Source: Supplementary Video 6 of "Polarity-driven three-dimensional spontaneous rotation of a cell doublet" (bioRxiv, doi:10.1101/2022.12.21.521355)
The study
The authors embed MDCK II cells (dog kidney epithelial line) in a thin layer of Matrigel close to the coverslip, film pairs of adhering cells (doublets) live, and combine imaging, perturbations and physical modelling to ask how mechanical interactions between cells relate to their movement in three dimensions.

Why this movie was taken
It is part of the description of where adhesion and cytoskeleton proteins lie in doublets. Cells stably express VASP-GFP (grey; vasodilator-stimulated phosphoprotein), used as a live marker of focal contacts, the sites of adhesion to the matrix. No drug or other perturbation is mentioned. There are six panels (two rows of three), apparently six separate doublets under one shared clock, though the legend does not say so. Clock in hh:mm, from 00:00 to 00:22; 12 frames, so about 2 min apart if evenly spaced. Time zero is the start of the movie. Scale bar 5 µm. Whether each panel is a single plane or a projection is not stated.

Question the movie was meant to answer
Where in the doublets is the VASP-GFP signal found, and does its distribution change over time?

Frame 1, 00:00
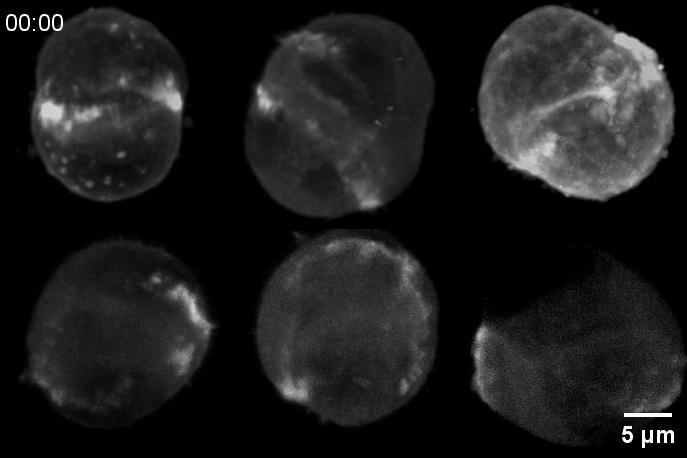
Each doublet is a pair of MDCK cells held together by a cell-cell junction, with its outer surface against Matrigel. There, integrins bind matrix proteins such as laminin and connect through adaptor proteins to actin. VASP is recruited to these sites, where it promotes actin filament elongation at barbed ends. In MDCK cells stimulated with a growth factor, VASP also gathers at cadherin junctions under tension (PMC4661603), and elsewhere it works in protrusions, so VASP-GFP alone cannot prove that a patch is a matrix contact. The movie asks where these actin-linked sites lie and whether they persist or are remodelled over 22 minutes, which matters because traction must pass through such sites if the cells are to move against the matrix.

At the start, VASP is already concentrated unevenly, over a weaker cytoplasmic pool. In the first doublet of the top row, it is strongest where the junction meets the outer surface on both sides, with smaller puncta elsewhere. The third also has VASP along a curved band between the cells, probably the junction, and in broad patches on opposite flanks. In the bottom row, the patches hug the outer edge, as expected for matrix contacts; a junction is hard to discern, except that the middle doublet shows a faint straight line, possibly its junction, ending in a VASP patch. The patches are probably clusters of contacts under tension, but one frame cannot show force, turnover or movement.

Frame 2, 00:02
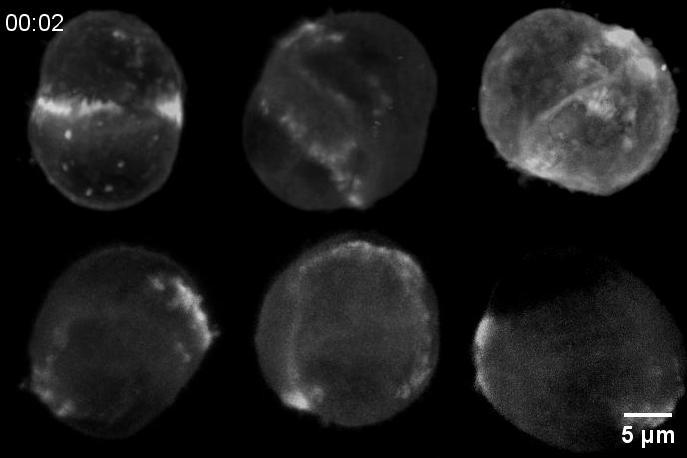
The doublets appear to be turning while they remodel their VASP-rich sites within two minutes. In the third doublet of the top row, the junctional band has straightened and swung anticlockwise by roughly 10°, VASP has dimmed at the lower flank, and a cluster stands out beside the junction. In the first, the VASP at both ends of the boundary has shifted several degrees the other way, clockwise, and now forms a jagged band along much of the boundary, with a gap before the patch at its far end. The short teeth suggest actin bundles meeting the boundary, either at cadherin contacts or at matrix contacts beside it. In the second, the bright flank patch has faded while an oblique row of puncta has strengthened.

Sites may be carried round with the cells, or contacts may assemble on one side and disassemble on the other as VASP exchanges with the cytoplasm; a focus shift could also bring different sites into view. The bottom-row doublets largely keep their peripheral patches, so the regions of probable matrix adhesion outlast the changes in fine pattern there.

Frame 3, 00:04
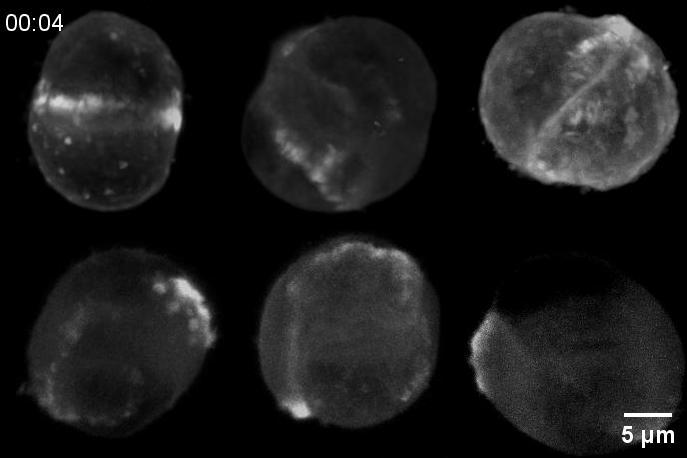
The doublets keep turning and renew individual VASP sites as the zones that hold them shift. In the third doublet of the top row, the junction has swung anticlockwise by another 10° or so and is a thin, separate line. Streaks roughly a micrometre long fan out beside its upper end and cluster along its other side. Elongated streaks are typical of focal contacts pulled by actin bundles, so these are probably matrix contacts near the junction rather than cadherin sites, although tension is not measured here. In the second, puncta at both ends of the oblique row have dimmed, and VASP is now concentrated in a shorter, forked row of small parallel streaks lying across its length.

The first doublet's band looks smoother, so its earlier teeth were short-lived or have shifted focus. In the bottom row, the first doublet's flank patch is denser, and the last keeps one patch while the opposite one fades. The middle doublet's straight line still ends in a bright VASP patch, consistent with a junction meeting the outer surface.

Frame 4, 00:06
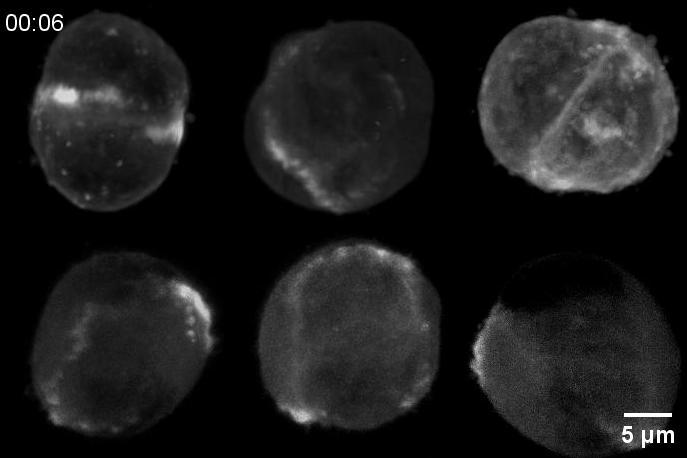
The doublets carry their VASP zones round as they turn, and in the first doublet of the top row the pattern becomes lopsided. Its band across the boundary has split: VASP is now packed into a dense spot near one end with a weaker stretch beside it, while the patch at the opposite end reaches inward as a wedge, offset toward the other cell. The VASP pattern has turned clockwise by roughly 10° in these two minutes. Perhaps each cell holds its own cluster on opposite sides of the pair, although a tilting boundary would look similar.

In the second, the forked streaks have given way to a thinner curved line nearer the outer edge, and a short arc of VASP now shows on the opposite flank. In the third, whose junction has turned a further 10° anticlockwise, the fan of streaks has shrunk to puncta, while those across the junction have merged into one patch, so single contacts probably last only minutes unless focus shifts.

In the bottom row, the first doublet keeps its flank patch as a narrower rim with puncta behind it. The middle doublet's straight line has dimmed a little but remains in place.

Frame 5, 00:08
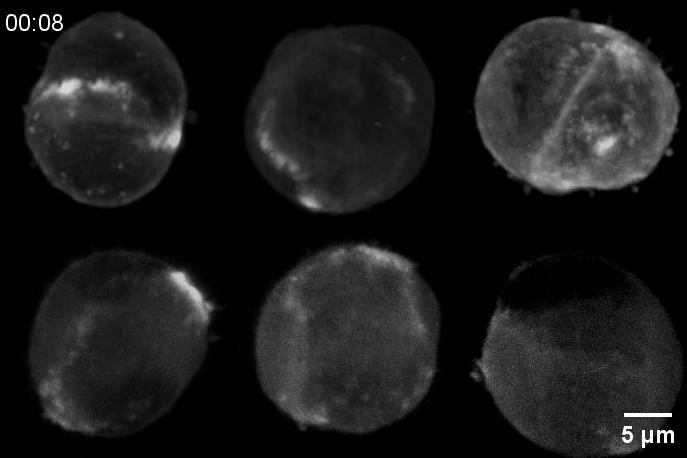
The doublets are turning, and in the first doublet of the top row the two main VASP clusters move in opposite directions on opposite sides of the pair. The jagged band has shifted roughly a micrometre toward one cell, while the opposite patch has moved the other way and resolved into short oblique streaks. The whole pattern has now turned clockwise by about 30° since the start, with steps the same way in every interval, which fits clusters carried round with the pair better than isolated gain on one side and loss on the other, although renewal within the clusters continues.

In the second, the curved line has broken into clumps, with a dense spot where it reaches the outer edge. In the third, the patch beside the junction has condensed to a bright core among puncta, while the junction has turned roughly 40° anticlockwise since 00:00. It keeps its identity as one continuous line, so it is steadier in form than the VASP clusters, but not fixed in place.

In the bottom row, the first doublet's rim has become more compact. The last has lost most of its flank patch, leaving a small tuft outside a slightly withdrawn edge, perhaps a retracting or new protrusion. Even long-lasting zones can therefore fade.

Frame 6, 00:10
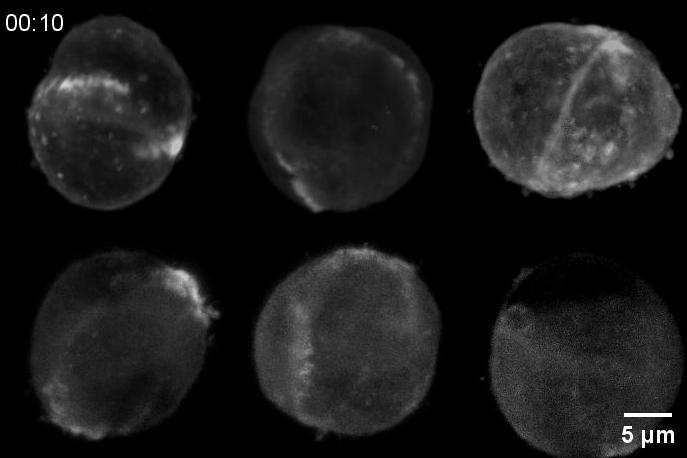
The doublets are building new VASP rows while older clusters break up. In the middle doublet of the bottom row, VASP has gathered into a jagged line of puncta along an inner band that was diffuse two minutes ago, while its flank patch has dimmed. This resembles the first top-row doublet, whose band is again finely toothed as it continues clockwise, so teeth can re-form within one zone, probably as actin bundles engage successive contacts.

In the second top-row doublet, clumps have become two thin segments, one reaching the edge and both further clockwise, and the arc on the opposite flank has strengthened into a longer row of puncta. In the third, the bright core has dispersed into puncta while VASP has concentrated where the junction meets the outer surface. That junction has turned several more degrees anticlockwise and now bows, so the line between the cells bends as well as turns.

The first bottom-row doublet's rim has widened inward beside a small protrusion. The last has lost its tuft; a faint ring now lies inside that edge, possibly a vesicle or folded membrane left by retraction.

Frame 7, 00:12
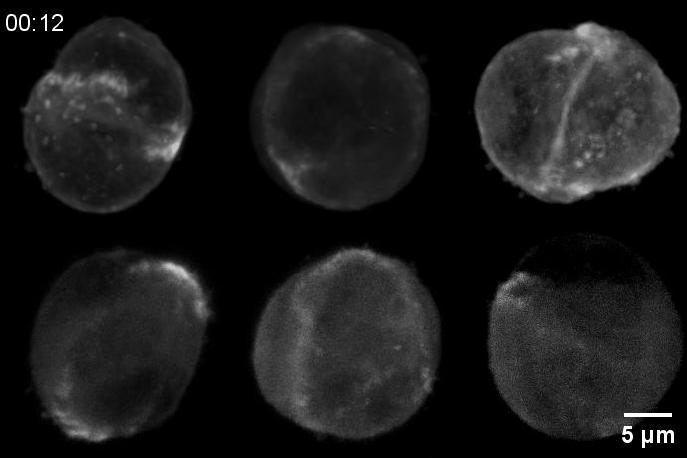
The doublets can rebuild VASP sites in a zone that had faded. In the last doublet of the bottom row, VASP has returned within two minutes to the flank that lost its patch, with short streaks along an edge that now bulges outward, roughly 10° further clockwise. The faint ring has opened into this bright rim, so it was probably an early fold or ruffle of the recovering edge rather than the retraction remnant I suggested. The whole pair has also shifted by about 2.4 µm in the same interval, so a change of focal plane may contribute to the sudden return.

In the third top-row doublet, the junction keeps turning anticlockwise; a VASP-rich bulge extends beyond its upper end and fresh streaks lie in the cell beside it, while a patch condenses near its lower end. Local actin assembly may be pushing the membrane out there, though tilt could add to the effect.

Elsewhere, the first top-row doublet's flank patch fans into oblique streaks, and the second's segments become a forked cluster. In the bottom row, the first doublet's rim lengthens into a smooth arc as its protrusion disappears, while the middle doublet's inner row turns diffuse again, so its teeth lasted only minutes unless focus shifted.

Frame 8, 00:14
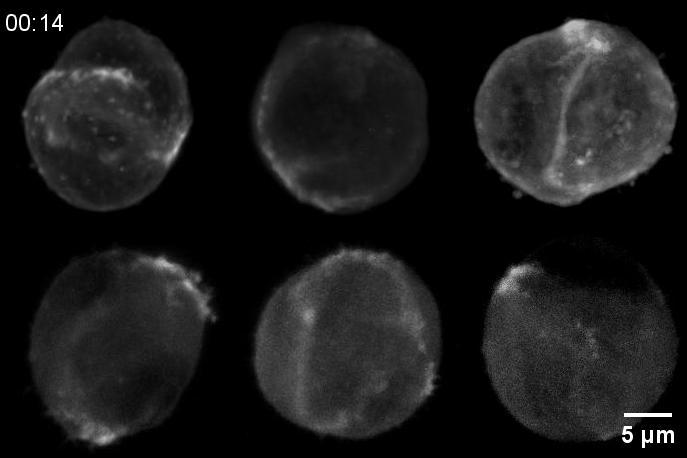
The doublets go on turning while some of their edges become more active. In the first bottom-row doublet, the smooth arc has broken into a ragged, spiky margin within two minutes. This probably reflects ruffles or short actin-filled protrusions, since VASP also works at protruding membrane, so not all of this signal need be matrix contacts. At its other pole, VASP has moved anticlockwise by roughly 10°.

In the last doublet, the flank patch has become denser along the border with a very dim cap, and patch and cap border have both moved clockwise. That cap is probably the partner cell expressing little VASP-GFP, which would place the patch in the brighter cell, where the junction meets the outer surface.

In the third top-row doublet, the junction has swung another 5-10° anticlockwise, and the bulge at its upper end has broadened while the neighbouring streaks thin to faint strands leading toward it. The first's band is a smooth arc again and its opposite patch a narrow rim; the second's forked cluster has flattened along the edge. The bottom middle doublet's inner line has sharpened, with a dense spot at one end, which makes a junction more plausible.

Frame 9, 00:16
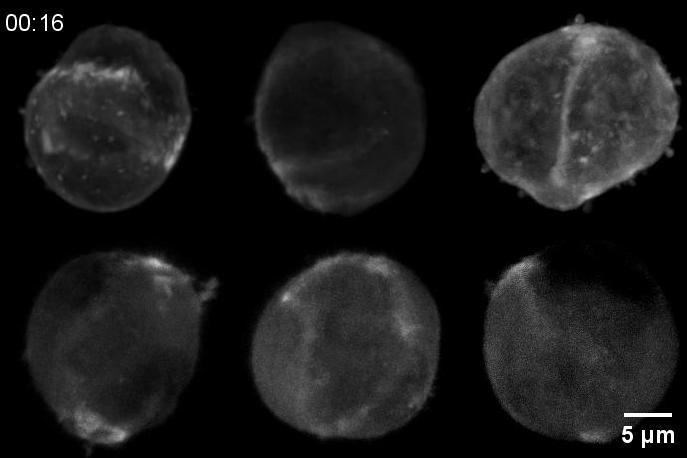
The doublets are withdrawing some active edges while VASP persists at sites behind them. In the first bottom-row doublet, the spiky margin has collapsed to a small dim tuft, leaving a bright rim and short streaks just inside the border. This supports reading the spikes as short-lived ruffles or protrusions, with the inner streaks probably matrix contacts. Its opposite patch has spread inward. The two poles thus differ in form, yet both have moved anticlockwise by nearly the same angle, roughly 7-8°, as expected if the pair turns as one.

In the third top-row doublet, VASP has dimmed at the junction's upper end and the strands leading there have gone. At the lower end, the outer surface now forms a blunt bulge flanked by shallow indentations, with VASP concentrated on one flank rather than at the tip. Cortical contraction or local pushing could shape this.

The first doublet's band is toothed again, and the second's edge patch has split into streaks reaching inward. In the bottom row, the middle doublet's line has blurred and its dense spot now lies at the outer edge or has been replaced there, while the last's flank patch has thinned and moved further clockwise.

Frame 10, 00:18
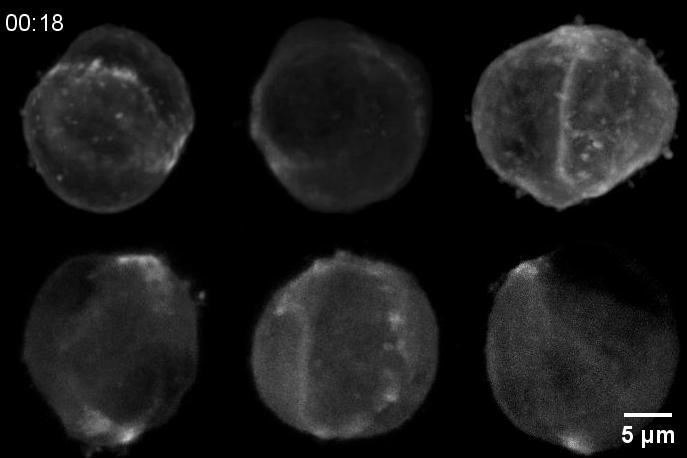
The doublets strengthen VASP sites at opposite poles as they turn. In the last bottom-row doublet, the pole opposite its flank patch held only a small patch two minutes ago; VASP there is now about half as bright again, where the surface comes to a slight point. Meanwhile the flank patch has moved roughly 9° further clockwise. The two poles therefore need not gain VASP together, probably because recruitment is local, with actin assembly or pulling, though refocusing could contribute.

In the third top-row doublet, the blunt bulge has sharpened into an apex, and the junction's lower end now hooks toward the VASP-rich flank. Uneven tension where junction and outer surface meet could do both, but tension is not measured. Nearby puncta have rearranged.

In the middle bottom-row doublet, the line has returned, longer and separating brighter from darker cytoplasm, which favours a junction between unequally expressing cells; opposite it, the diffuse inner band has condensed into separate clusters. The first bottom-row doublet's tuft has shrunk to a speck, completing its withdrawal, while both its poles keep moving anticlockwise. The second top-row doublet's inward streaks have weakened, while the first keeps its toothed band.

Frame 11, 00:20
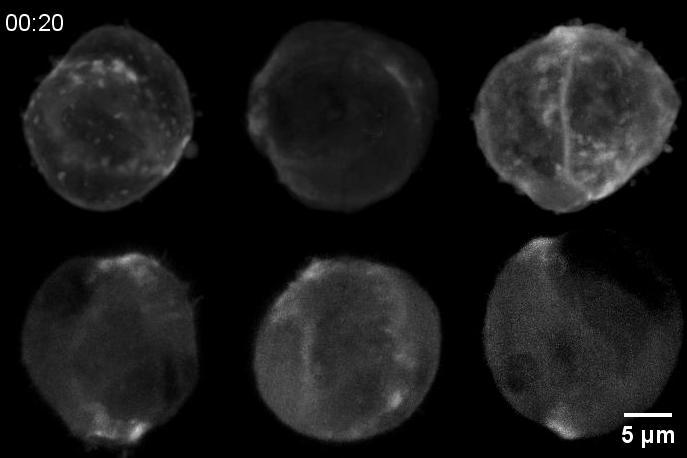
The doublets are extending one cell past the end of the junction while adding VASP sites beside it. In the third top-row doublet, the pointed apex has rounded into a smooth lobe continuous with one cell, and the junction now bends beneath the neighbour to a VASP-rich spot on its flank. The apex I described is therefore probably that cell's protrusion, not just a tension point; VASP is not concentrated at its tip, so contraction-driven bulging is as plausible as actin-driven pushing. New patches, one curled, line the junction inside the protruding cell, and puncta have multiplied in its neighbour, unless focus shifted. A small body on this doublet's outer surface has stayed within a few degrees of one place since 00:06, while the junction turned about 40°, so the pair turns against its surroundings rather than with the stage.

In the second doublet, the cluster on the flank opposite the edge patch has brightened into a streak, after moving clockwise from the top of the pair. The first's toothed band has broken into puncta.

The last bottom-row doublet keeps both polar patches, which have shifted in opposite directions; the flank patch is now about 60° clockwise of its starting place, a substantial turn. The middle doublet's line has shortened and faded.

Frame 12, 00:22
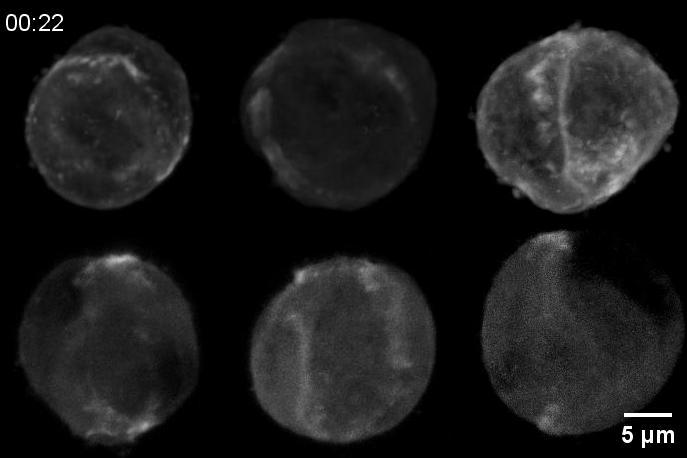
The doublets finish the movie still turning and rebuilding VASP sites within broad zones. In the last bottom-row doublet, the two polar patches have again shifted in opposite directions, by roughly a micrometre, and the border with the dim cap has moved alongside the nearer patch. Patch and partner cell border thus move together, as in a turning pair: the flank patch has now gone about 65-70° clockwise, although renewal of contacts within it could also contribute.

In the third top-row doublet, patches in the protruding cell have gathered into a zigzag row set back from the junction, while puncta in its neighbour have merged and the flank spot has dimmed. The lobe and bent junction persist, so that shape outlasts the VASP clusters around it. The small body on its outer surface now stands clear of the edge, as if the turning cell had left it behind.

The first doublet's puncta have rejoined into a toothed band; the second's edge now bulges beyond its VASP patch, and its opposite streak has become more diffuse. In the middle bottom-row doublet, the line now runs almost to the edge, favouring a junction, while its opposite cluster has vanished and new VASP marks the outer surface. Individual sites last minutes, whereas several zones endure, unless focus shifts exaggerate the turnover.

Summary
MDCK doublets turn while rebuilding their actin-linked adhesion sites. VASP-GFP marks patches and short streaks over a weaker cytoplasmic pool. Individual sites change between frames two minutes apart, whereas several broad zones last much longer. From 00:00, VASP is concentrated at the outer surface and near the junction's ends. In the first top-row doublet it forms a toothed band that advances from the boundary over the partner's area by 00:12-00:22.

Five of the six pairs turn visibly. The third top-row junction swings roughly 65-80° anticlockwise, and both polar patches of the first bottom-row doublet travel about 60° the same way. The last bottom-row doublet's flank patch and dim partner turn about 65-70° clockwise, the first top-row clusters about 50° clockwise, and the second top-row doublet's lower cluster roughly 70° clockwise, followed by one on the opposite flank. These rates, about 140-200° per hour, resemble the turning of doublets carrying E-cadherin and myosin reporters in another movie of this study (about 145-165° per hour), so VASP-GFP is not needed for it. Much apparent local gain and loss of patches was therefore displacement with the turning cells. Protrusions also came and went, notably at 00:14-00:16. Traction was not measured.

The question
VASP-GFP lies mainly in patches at the outer surface, often at opposite poles, and in rows of puncta or streaks near the cell-cell boundary. A thin junctional line is clearest in the third top-row doublet; the middle bottom-row doublet has a fainter line, probably also its junction. The distribution changes: sites reorganise within minutes, and zones shift around the pair, best shown at 00:00, 00:12 and 00:22 in the first and last bottom-row doublets. The middle bottom-row doublet's line stays within about 10° of its first direction and the pair shows no clear turn, though turning about an axis in the image plane could escape notice.

The movie answers partly. It shows location and change, but focus shifts and unknown projection limit turnover estimates. The second and third top-row doublets dim while the bottom row brightens slightly, so simple bleaching does not explain the changes. The last bottom-row pair jumps about 2.4 µm between 00:10 and 00:12. VASP alone cannot separate matrix contacts from junctions or protrusions.

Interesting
1. VASP zones travel with turning cells, although a contact anchored to still matrix should stay put. Small bodies on the outer surface of the third top-row doublet stay within a few degrees of one place, one from 00:06 to 00:22, while the junction turns about 40°. If they are held by the Matrigel, the matrix there does not turn with the cells, which favours contacts being renewed as cells move. The travel is clear; its cause is uncertain. Test: film VASP with paxillin and beads in the Matrigel.

2. Clusters sit on opposite sides of the pair, perhaps one per cell. In the first top-row doublet they seem to lie toward each cell's advancing end; in the third at 00:22 they seem to trail. In the last bottom-row doublet the flank patch lies toward the brighter cell's advancing end, but the opposite patch cannot be assigned to a cell. They could mark opposed cell polarities that drive turning. Moderate confidence in the arrangement, low in its role. Test: label the two cells differently, image in 3D, and locally activate or inhibit Rac.

3. Three doublets turn clockwise and two anticlockwise, which, with the stationary surface bodies, argues against stage rotation and a fixed handedness. Moderate confidence, since only six pairs are shown. Test: score direction and axis in many doublets.

